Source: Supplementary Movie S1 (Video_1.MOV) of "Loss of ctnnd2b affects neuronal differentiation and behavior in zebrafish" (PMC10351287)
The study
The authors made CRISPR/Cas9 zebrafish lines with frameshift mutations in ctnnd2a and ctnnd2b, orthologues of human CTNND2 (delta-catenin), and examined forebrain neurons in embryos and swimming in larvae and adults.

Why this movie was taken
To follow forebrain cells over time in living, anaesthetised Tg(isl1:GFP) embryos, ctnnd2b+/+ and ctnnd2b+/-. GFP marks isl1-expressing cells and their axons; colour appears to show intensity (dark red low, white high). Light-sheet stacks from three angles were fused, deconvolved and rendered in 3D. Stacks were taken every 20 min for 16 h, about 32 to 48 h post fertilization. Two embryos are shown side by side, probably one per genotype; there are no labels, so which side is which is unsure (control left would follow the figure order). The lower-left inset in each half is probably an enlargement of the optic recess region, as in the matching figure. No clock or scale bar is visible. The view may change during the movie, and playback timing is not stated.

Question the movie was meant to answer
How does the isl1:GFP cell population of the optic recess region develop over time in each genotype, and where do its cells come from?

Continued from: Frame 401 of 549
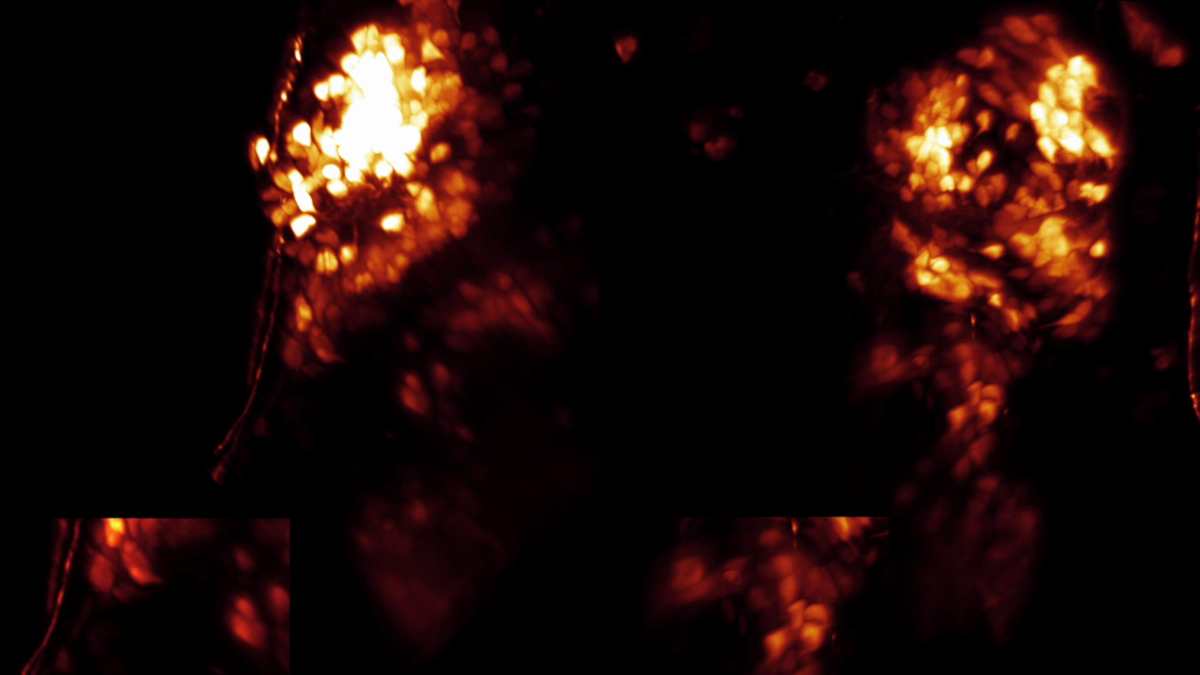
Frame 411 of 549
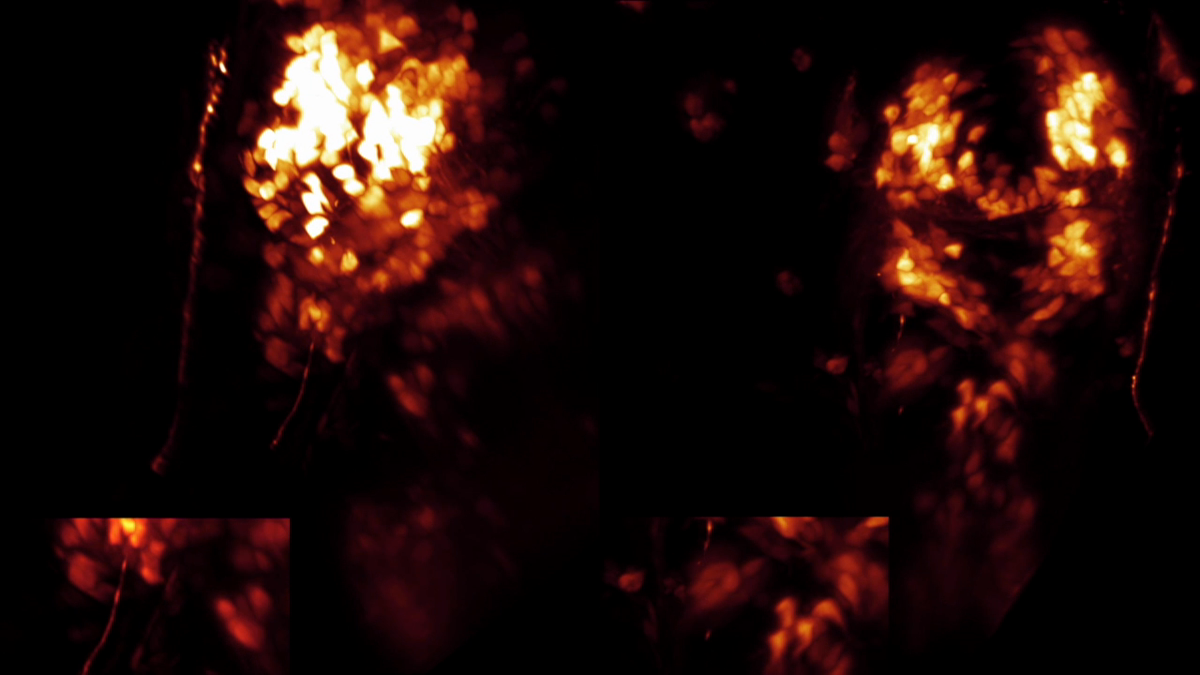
The neurons keep their shapes and brightness while the heads turn, so this still looks like one time point, but the right embryo's bilateral plan is now much clearer. It has turned about halfway round and shows nearly the mirror image of its starting view. Its telencephalic clusters stand apart across a dark midline space, linked only along their ventral edge by a shallow arc of small, dimmer neurons. Fine fibres run just ventral to this arc, through the cell-poor band between the clusters and ventral flanks. This strengthens the idea that commissural axons, probably the anterior commissure, occupy that band.

The ventral flanks converge on the midline as two lines of elongated neurons, with the optic recess group just beyond their meeting point. The 48-hour optic recess region is bordered by the anterior and postoptic commissures (PMC5390081), so these flanks probably belong to that region as well. Inward movement would then redistribute cells within it, and alignment alone does not show movement.

The left embryo's single bright mass resolves into two lobes, and its skin axons, having crossed, diverge again in reversed order, confirming that they had only overlapped. The right embryo's thin axon remains visible as a beaded segment sliding across the neurons, so its earlier fading was not retraction.

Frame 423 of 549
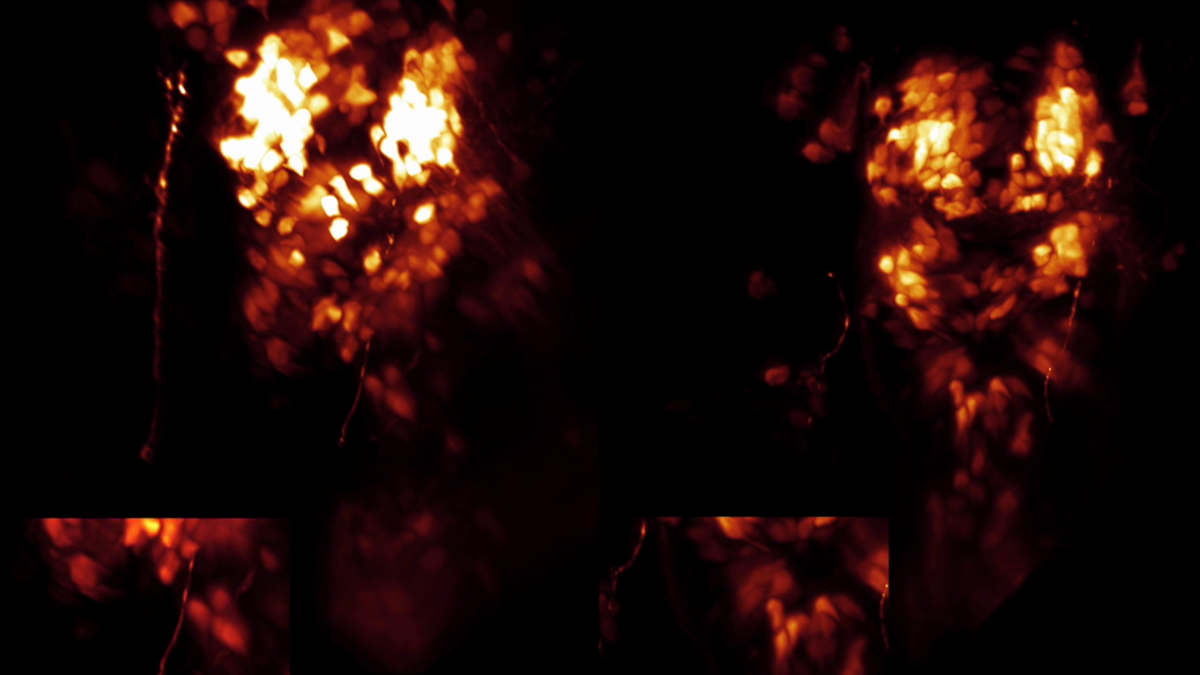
The neurons keep their shapes and brightness while the heads turn, so this is probably still one time point, but the left embryo now shows the same bilateral plan as the right. Its telencephalic clusters part across a dark midline space, and the few very bright neurons of its ventral chain now appear between the two. They shift against hazier cells behind them, so they lie at a different depth, probably shallow on the face of the head that carries the skin axons. Because this view is still oblique, it does not place them at the midline, and it does not overturn their face-on position beside one cluster.

The left embryo's thin axon seemed to emerge from a bright ventral flank neuron, but it slides off that cell toward the edge of the optic recess group. It is therefore a superficial fibre rather than a process of either population.

In the right embryo, the midline arc folds visually into one cluster, while the cell-poor band and the narrow optic recess group persist. Its skin axons swing past opposite flanks, again by parallax rather than growth.

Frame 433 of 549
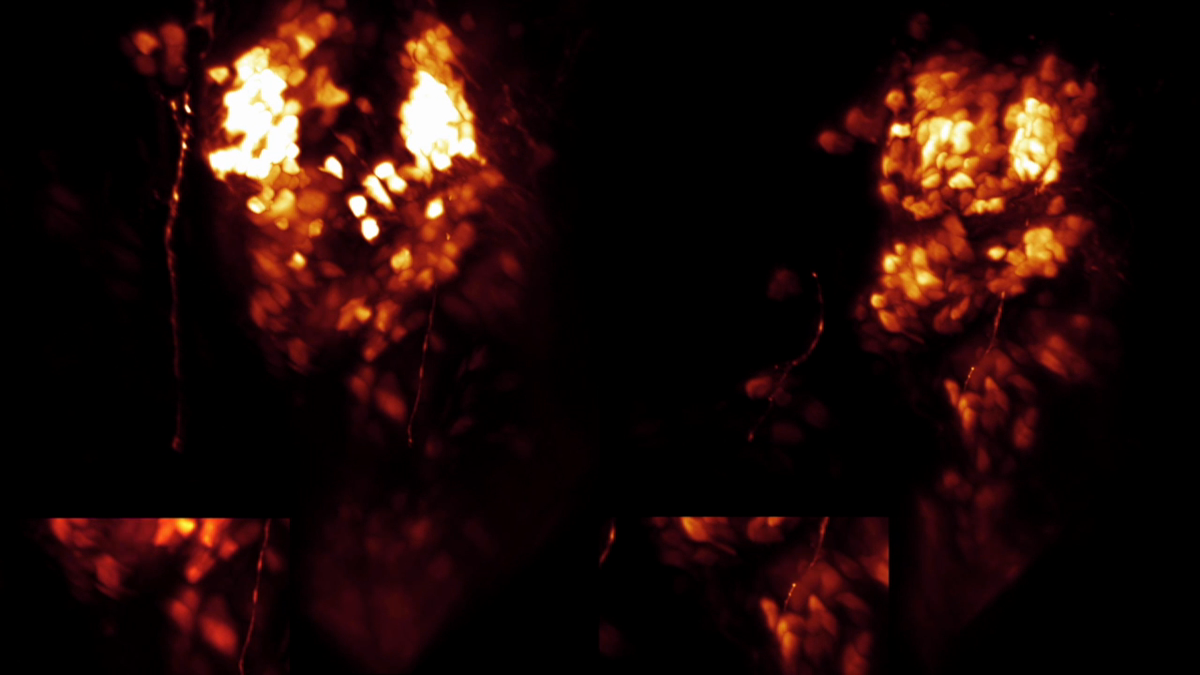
The neurons keep their shapes and brightness while the heads turn, so this is probably still one time point. In the left embryo, the telencephalic clusters draw further apart around a dark midline space. The handful of very bright neurons now resolves as separate, compact cells that drift toward one cluster as the view approaches face-on, with one more near the other cluster's medial edge. That drift is expected for cells lying shallow and to one side; their high GFP could mean earlier or stronger isl1 expression, though a shallow position would also brighten them.

In the right embryo, the cell-poor band still divides the telencephalic clusters from the ventral flanks, as expected if commissural fibres fill it. The optic recess neurons stay grouped, now with a clearer dark gap from dim cells on one side, so those cells need not be feeding into the group.

The right embryo's long skin axon slides from beside the optic recess group onto its edge, while the left embryo's thin axon crosses its group and slides clear. These shifts again indicate superficial fibres, not innervation.

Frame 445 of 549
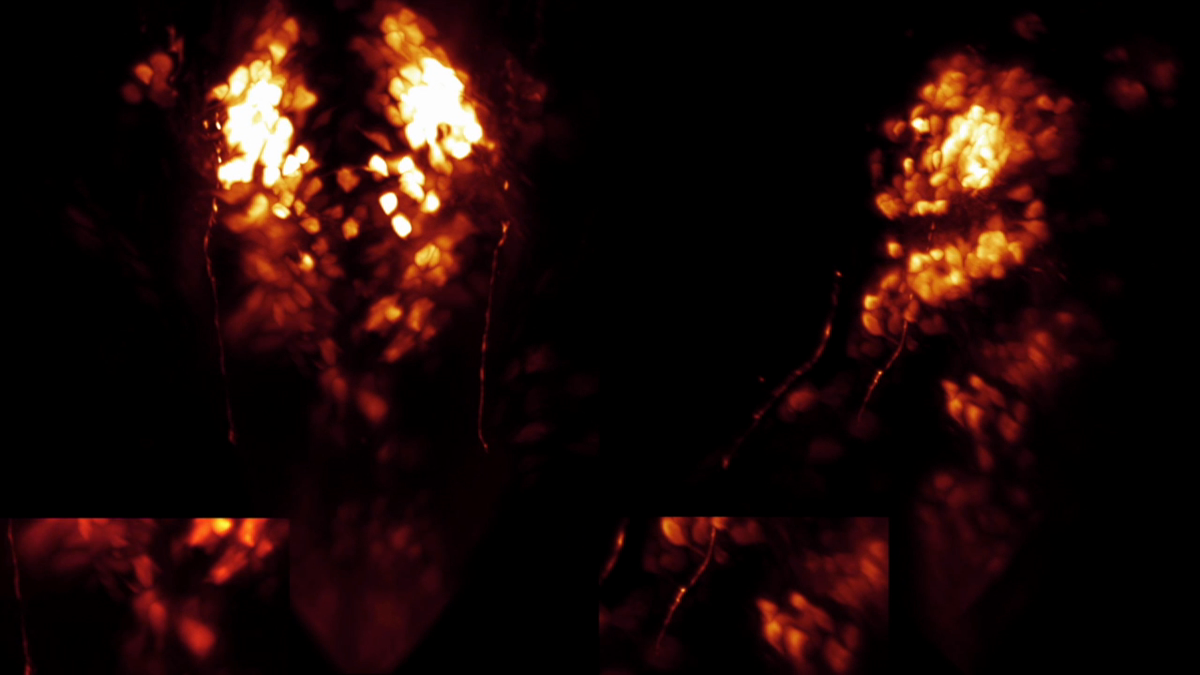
The neurons keep their shapes and brightness while the heads turn, so this is probably still one time point. The left embryo now comes close to face-on, turned about halfway round so that its sides are mirrored, with its telencephalic clusters and skin axons nearly symmetric. A dark midline space continues ventrally between the flanks, probably isl1-negative progenitors or ventricle, and the flanks converge on a few dim optic recess neurons.

In this view, the very bright neurons lie to one side, next to one cluster's ventromedial edge, with only dimmer cells opposite. Allowing for the mirroring, this is the same side as in the first face-on view, so they probably belong to that cluster's ventral edge.

In the right embryo, the clusters overlap in near-profile, yet the cell-poor band persists, and a wide dark gap now separates the optic recess neurons from the ventral flanks. That favours a discrete population but leaves its origin open. The long skin axon slides entirely off this group, while its beads continue dorsally across the flank and band, confirming a superficial course.

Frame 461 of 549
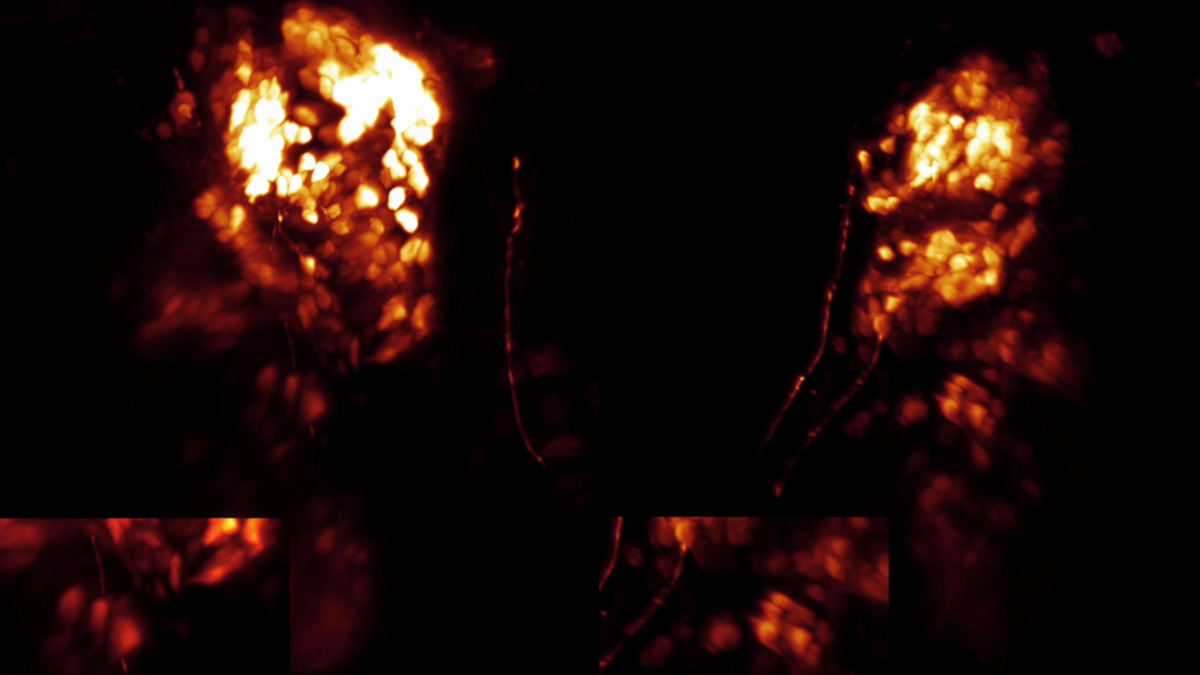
The neurons keep their shapes and relative brightness while the heads turn, so this is probably still one time point. In the left embryo, an arc of compact neurons now appears along the ventral edges of both telencephalic clusters, much like the right embryo's, enclosing a dark pocket with a single neuron in it. More ventrally, hazy cells come to fill the apparent space between the flanks. In this oblique view they can overlap from other depths, so the midline gap seen face-on may still be real.

The left embryo's optic recess neurons resolve into about three parallel cells, still separated from the flanks by a dark gap. Overlap had hidden some of them, so its group looking smaller is weak evidence for a genotype effect.

The right embryo's two skin axons approach, cross and separate with their order reversed, so they lie at different depths and did not bundle. The shorter one now seems to end on a bright flank neuron, probably another overlap. The cell-poor band persists dorsally.

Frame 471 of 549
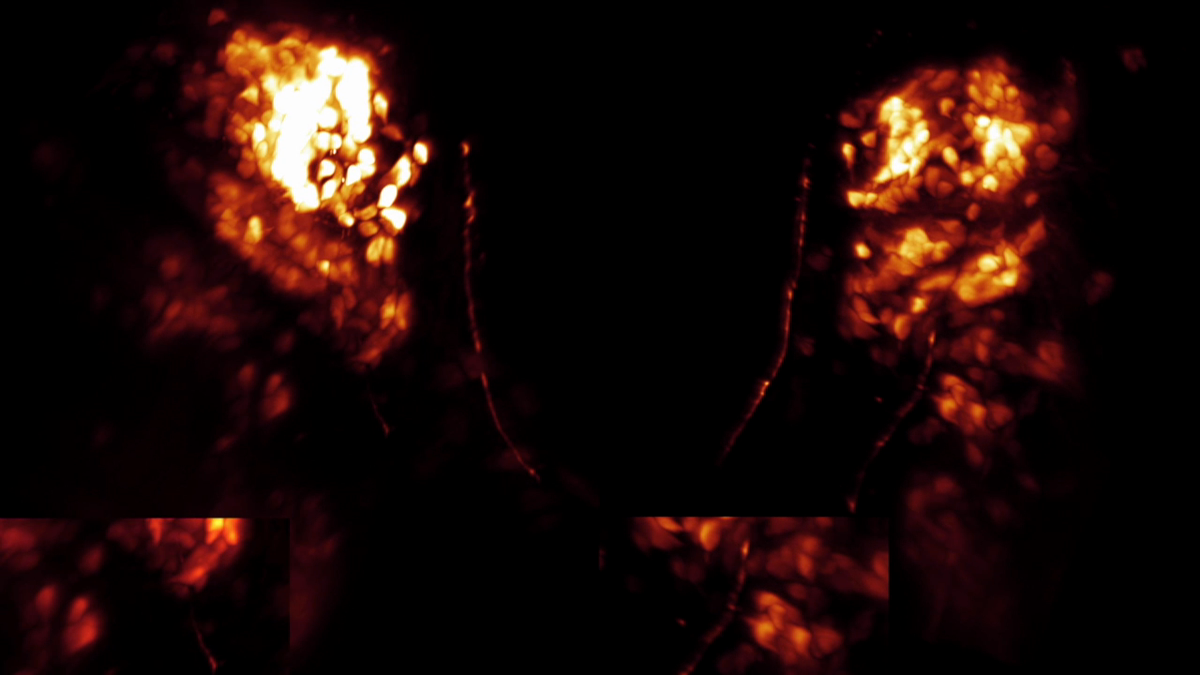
The neurons keep their shapes and relative brightness while the heads turn, so this is probably still one time point. As the left embryo's telencephalic clusters overlap towards profile, its very bright neurons swing out beyond their edge as a loose string of rounded cells. That supports a shallow layer along the ventral surface of the telencephalon; their strong GFP may therefore owe something to depth as well as to isl1 expression.

The left embryo's optic recess neurons close up from about three bodies to two by overlap, so cell counts there depend on the view. Its thin axon slides off this group into the dark space beside it, again fitting a superficial fibre.

The right embryo's telencephalic clusters separate into two lobes, as do its ventral flanks, and the cell-poor band still runs between the two levels. The skin axon that seemed to end on a flank neuron slides away from it towards the optic recess group, confirming that the contact was overlap.

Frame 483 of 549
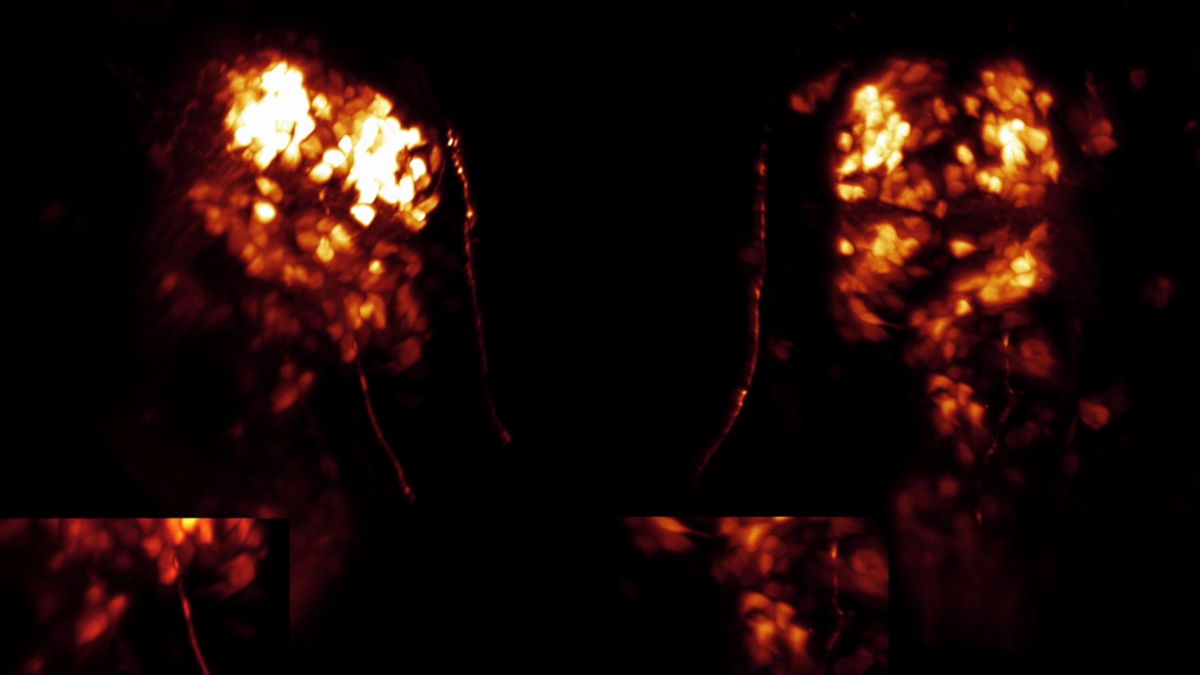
The neurons keep their shapes and relative brightness while the heads turn, so this is probably still one time point. The left embryo's telencephalic clusters open from profile into two lobes, and its string of very bright neurons folds back against the nearer lobe's edge, as expected for cells lying shallow beside that cluster.

As the lobes open, a dark, cell-poor band briefly appears between them and the ventral flanks, matching the right embryo's band before cells at other depths overlap it. Both embryos therefore probably share this layout, with commissural fibres as the likely occupants. The optic recess neurons remain a small group beyond the flank in each.

The left embryo's two skin axons approach, cross and separate in reversed order, so they did not bundle. One now seems to emerge from the ventral neurons, but it slid there from outside. The right embryo's thin axon likewise passes across its optic recess group, again indicating superficial fibres rather than innervation.

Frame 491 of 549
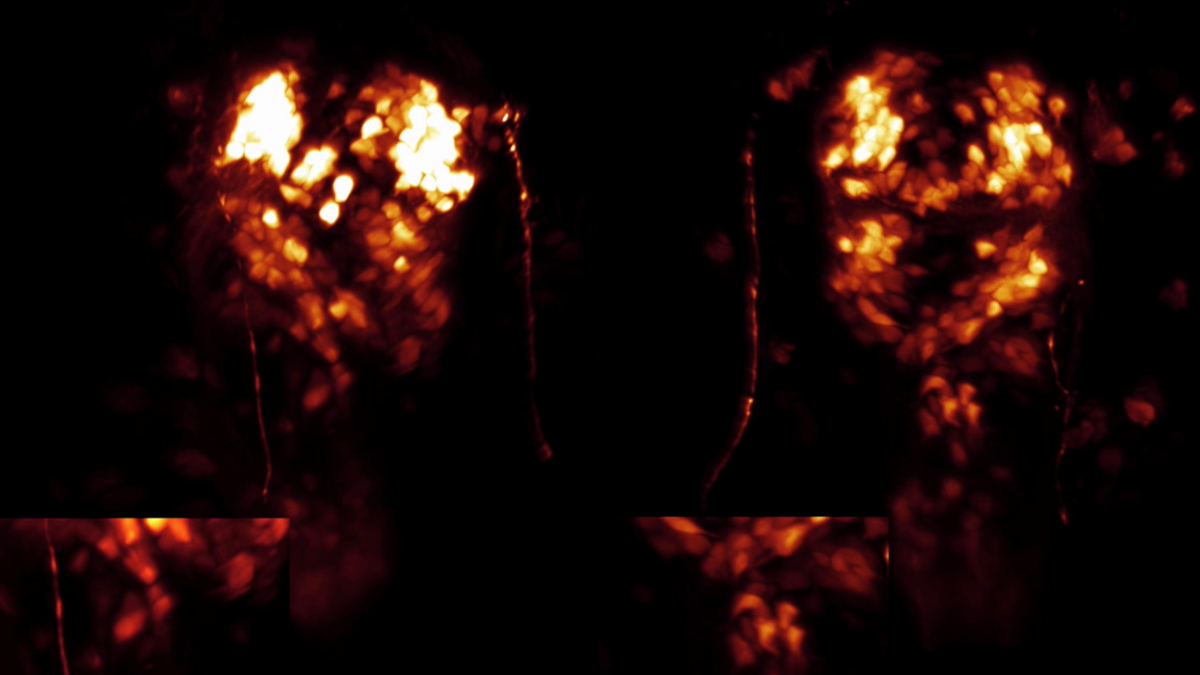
The neurons keep their shapes and relative brightness while the heads turn, so this is probably still one time point. In the left embryo, the telencephalic clusters part around a dark midline space, and its very bright neurons move from one cluster's edge to lie between the two as a few compact cells. The head is still turned obliquely, and cells lying shallow on its near face would shift this way, so their central position does not contradict a place beside one cluster.

The left embryo's flanks now converge on a short line of elongated neurons leading to its few dim optic recess cells. That makes a possible inward route, but shows no cell using it.

The left thin axon that seemed to emerge from the ventral neurons sweeps across the optic recess cells and out beyond the flank, where its beads continue dorsally. The right embryo's slides off its optic recess group too, confirming superficial fibres. That group stays compact, and the cell-poor band persists beneath the midline arc.

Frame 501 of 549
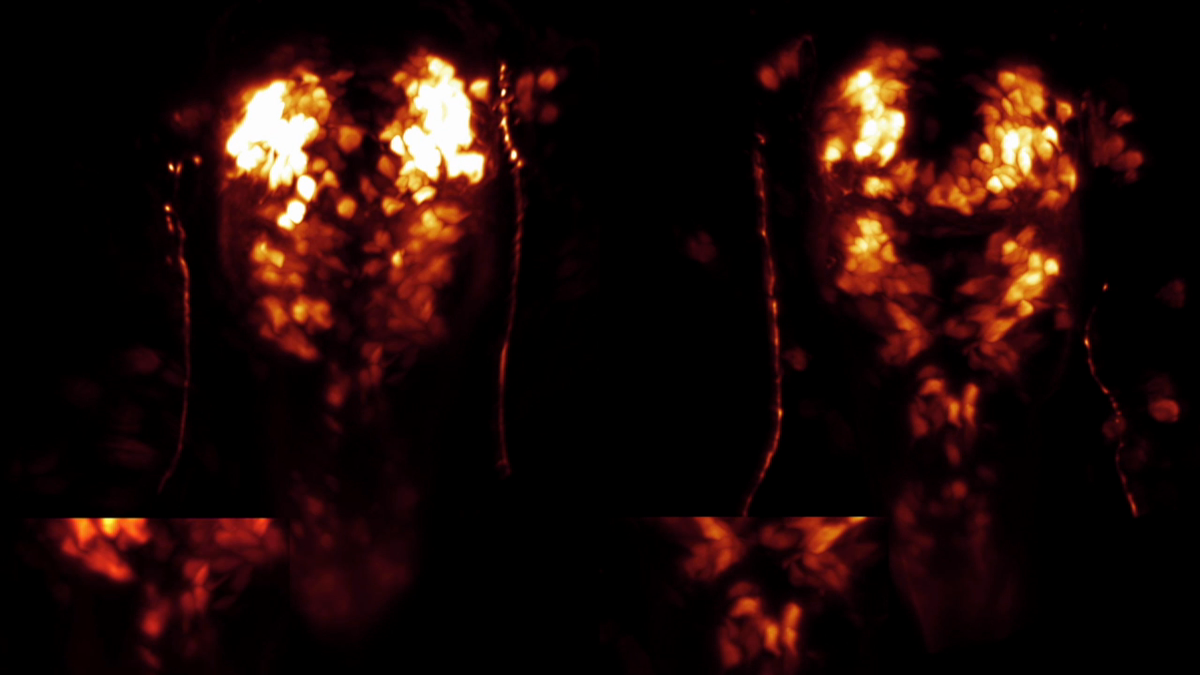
The neurons keep their relative brightness while the heads finish turning, so almost all of this interval is probably one time point. As the left embryo comes face-on again, with its skin axons flanking the head almost symmetrically, its very bright neurons slide from the midline to one cluster's ventromedial edge, opposite only dimmer cells. Both face-on views agree once mirroring is allowed for, so they probably belong to that side, an asymmetry one embryo cannot tie to genotype.

Its ventral flanks now part along the midline and the apparent line of neurons leading to the optic recess breaks up, so that inward route was partly overlap. Only a few dim cells remain there. The right embryo's optic recess group resolves into several parallel, elongated neurons, still apart from the converging flanks, and the cell-poor band persists dorsally.

At the very end both embryos advance together by one step to a final stack. Many cells shift or reshape slightly, by about as much as between earlier stacks, and the tip of one left skin axon now shows several bright ends, probably terminal branches. Development has therefore resumed in this last step, without any large rearrangement.

